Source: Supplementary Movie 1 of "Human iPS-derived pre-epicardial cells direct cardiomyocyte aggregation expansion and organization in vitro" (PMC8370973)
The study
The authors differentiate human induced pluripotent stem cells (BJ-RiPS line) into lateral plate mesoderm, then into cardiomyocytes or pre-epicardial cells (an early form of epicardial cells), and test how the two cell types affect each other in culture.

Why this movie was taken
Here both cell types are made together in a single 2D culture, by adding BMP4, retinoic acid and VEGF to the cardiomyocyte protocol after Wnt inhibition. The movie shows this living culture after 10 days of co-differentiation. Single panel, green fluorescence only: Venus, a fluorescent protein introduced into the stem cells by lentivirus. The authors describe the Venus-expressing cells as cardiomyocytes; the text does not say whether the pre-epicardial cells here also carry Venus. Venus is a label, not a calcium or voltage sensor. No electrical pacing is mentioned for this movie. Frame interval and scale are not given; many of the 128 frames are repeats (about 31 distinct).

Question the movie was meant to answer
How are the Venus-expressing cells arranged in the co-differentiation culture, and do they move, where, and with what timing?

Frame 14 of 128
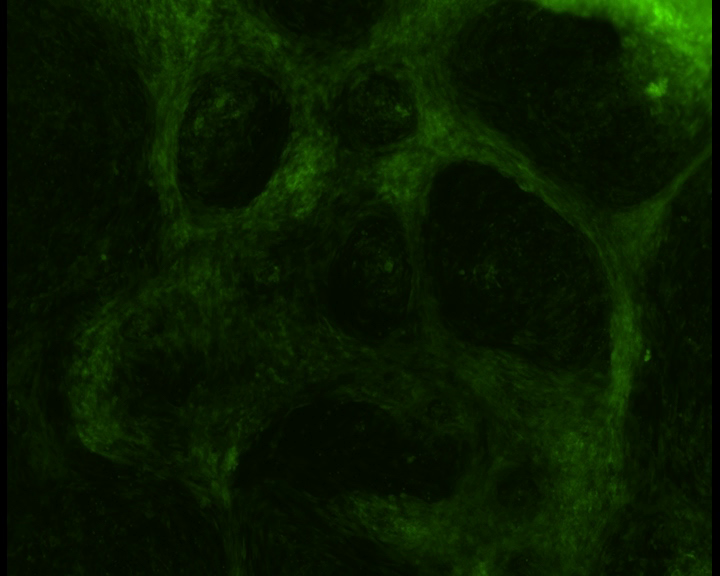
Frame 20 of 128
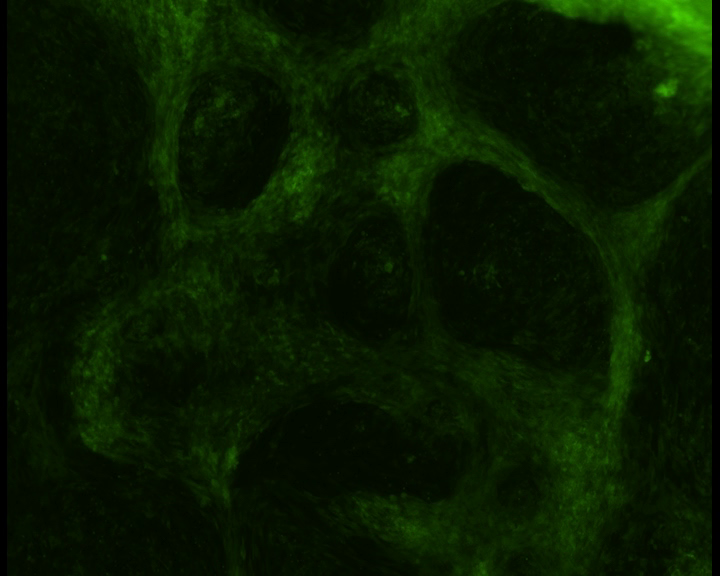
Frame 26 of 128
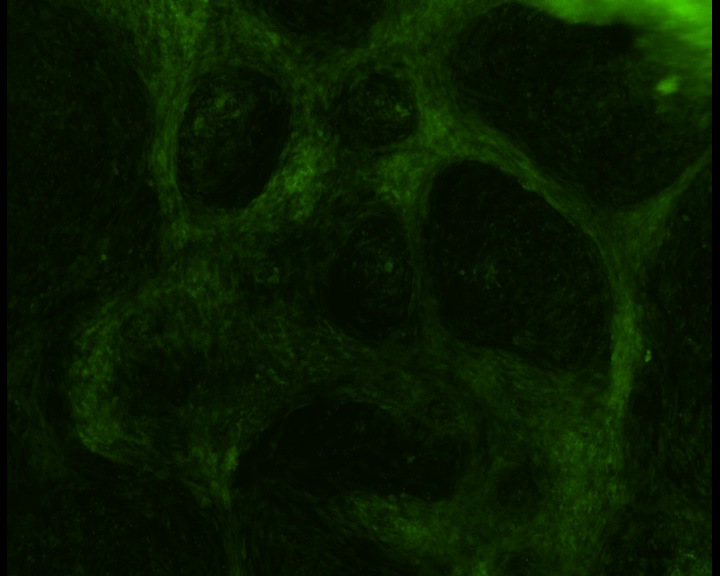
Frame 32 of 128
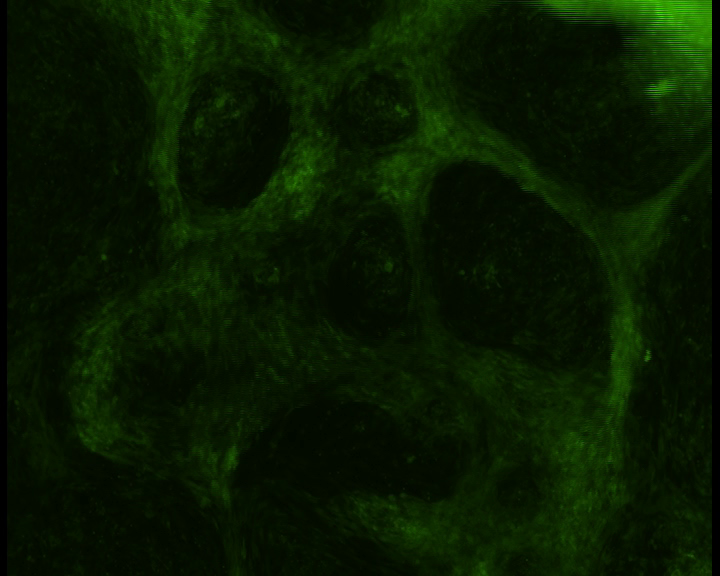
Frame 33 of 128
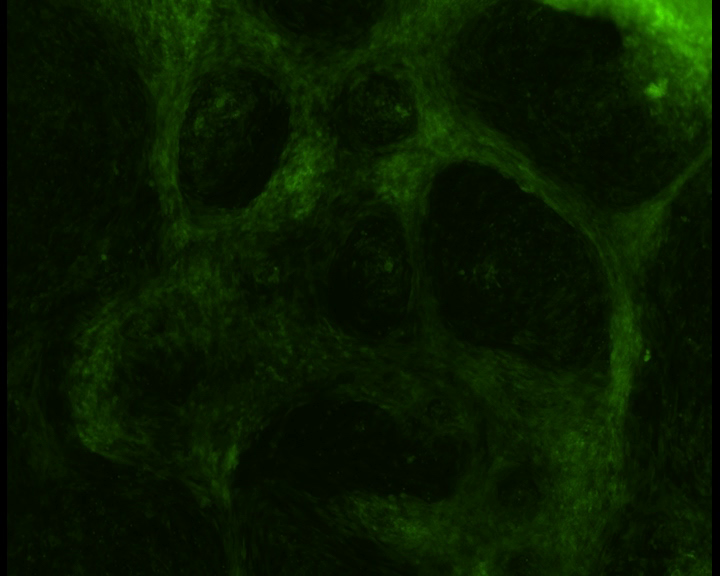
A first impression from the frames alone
Beats come in groups of three, each caught at a later stage, then a pause and a reset. The notes count six network excursions but treat them as equivalent. Compared sample by sample (about 21 distinct moments, roughly every 6 frames), they are not. The first sample of each excursion shows near cords only at 14, wider spread at 33, and near cords already starting at 45 with the whole network displaced at 51. The second samples run from far sheets strongly displaced (20, 39) to a weak residue (58). The second group repeats this: 76, 95, 108/114, then 83, 101, 120. After each third excursion the tissue is quiet (58-64, 120-126), and at 76 the stage resets to near cords only. So the beat interval is probably a little shorter than three samples for three beats, then longer. A strictly regular beat of 10/3 samples would catch successive excursions progressively earlier, the opposite of what is seen. Grouped beating, or an early third beat followed by a pause, fits better. This is inference from qualitative stages; sparse sampling and beat-to-beat variation remain alternatives.

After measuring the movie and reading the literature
Heart-cell sheet beats in threes, then pauses
In one dish of human stem-cell-derived heart muscle grown together with early epicardial-type cells, the muscle does not beat evenly: a roughly five-second clip shows two groups of three quick beats, separated by a pause about 1.7 times as long as the gap between quick beats.

Heart muscle grown together with early epicardial-type cells forms cords and sheets joined to a bright, thick mass at the edge of view. The first reader thought its six beats fall into two groups of three. Measurement confirms this for this one clip, provided the images were taken at even intervals; the file has no time stamps, so that cannot be tested.

The file holds 21 distinct images, shown 6.25 frames apart. I tracked 429 patches. Rest repeats to a few hundredths of a pixel, while beats move cords about one pixel and the mass five to eight. In 6 of 6 beats the mass moves first, then the near cords, then the far sheets.

The firmest test needs no model. The central cords are still at sample 1, already moving at sample 7 for the third beat, and still again at sample 11. So two intervals together last under six samples, yet the next alone exceeds four. Free fits give 2.76, 2.68, 4.73, 2.74 and 2.64 samples, and mass and network agree on the pause. Only one pause is complete; after the sixth beat the clip ends before another beat. Even periods from 1 to 6.5 samples fit far worse. Simulated even trains came back even, though the fit can lodge in poorer grouped solutions. The second group is not a copy of the first.

None of the five other movies opened shows groups of three. Movie 4, equally sparse, Movie 7 and paced Movie 3 are even. Some spheres in Movie 6 are uneven, and Movie 5 has one beat. No other co-differentiation movie exists.

The cause is untested. The visible mass pauses too and shows no failed fourth beat, so the beat is probably lost at or above the mass. A pause shorter than two intervals suits a hidden source delivering three of four impulses. But the expected shortening of intervals appears in the network and is reversed in the mass, and the delay between them does not grow to the last beat. A short self-ending burst or competing pacemakers fit about as well.

The paper cites this movie only as showing contraction, and its co-differentiation figures are stills. The nearest paper opened studies stimulated spheroids; another shows drug-induced runs and pauses, and untreated clusters are usually even. Grouped beating is a known kind of rhythm; what is new is one unreported instance here. Minutes of time-stamped calcium or voltage imaging that include the whole mass would settle it.

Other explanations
1) Even beat seen through sparse sampling (aliasing): excluded if sampling is even; <3%.
2) Uneven capture timing or cut images: ~12%. Against: images change every 6.25 frames, both groups match, Movie 4 of the same format is even. It would need about two samples' worth of time error in the pause. Cannot be ruled out without time stamps.
3) Looped or spliced clip: ~2%. Noise is independent and group 2 is sampled slightly earlier in phase (group repeat about 10.1-10.2 samples).
4) Self-ending burst of three from local re-entry or triggered activity: ~25%. Fits equal inner intervals and a silent pause; no returning wave seen, and not tested.
5) Two competing pacemakers (phase resetting/parasystole): ~20%. The mass leads 6 of 6 beats, so a second source would be out of view.
6) Premature third beat with compensatory pause: ~10%. The third beat is barely earlier than the second (2.68 vs 2.76) in the network and later in the mass.
7) Effect of excitation light or unreported pacing: not testable.

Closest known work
Nearest opened: PMC12900431, hiPSC-cardiomyocyte spheroids under periodic light pulses, N:M locking, and models of bigeminy/trigeminy in patients. Same: grouped rhythms in or modelled from this cell type through interacting rhythms. Differs: external stimulation, spheroids. 
PMC8802108 (opened): aminophylline gives tachycardia-like episodes alternating with long pauses in hPSC-CM bodies. Same: runs then pauses. Differs: drug-induced, pauses >3 s. 
PMC6773847 (opened): untreated hESC clusters vary little (mean CV 0.020). Here CV is about 0.26, but from only five intervals including the one pause. 
Abstract only: PMC4452796, unstable rhythm and re-entry in rat monolayers; PMC4585316, slow conduction in mixed strands. 
Bursting and Wenckebach rhythms in heart-cell cultures are recalled from general knowledge, not found by the searches, which cover open papers' titles and abstracts only. 
Left as new: an undrugged three-beat-and-pause rhythm in one epicardial/cardiomyocyte co-differentiation culture.

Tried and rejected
Growing mass-to-network delay up to beat 3 (block at the visible junction): suggested by raw traces, not supported by separate onset fits, where beat 2 has the longest delay. Shortening of the inner interval: present in the network, reversed in the mass. A fourth mass contraction in the pause: looked for, not seen. Aliased periods (about 1.11 and 1.43 samples) gave local dips but far worse fits. Copied second half: rejected by noise correlation. Not run: a search for returning waves or for a second source, and any test of capture timing.

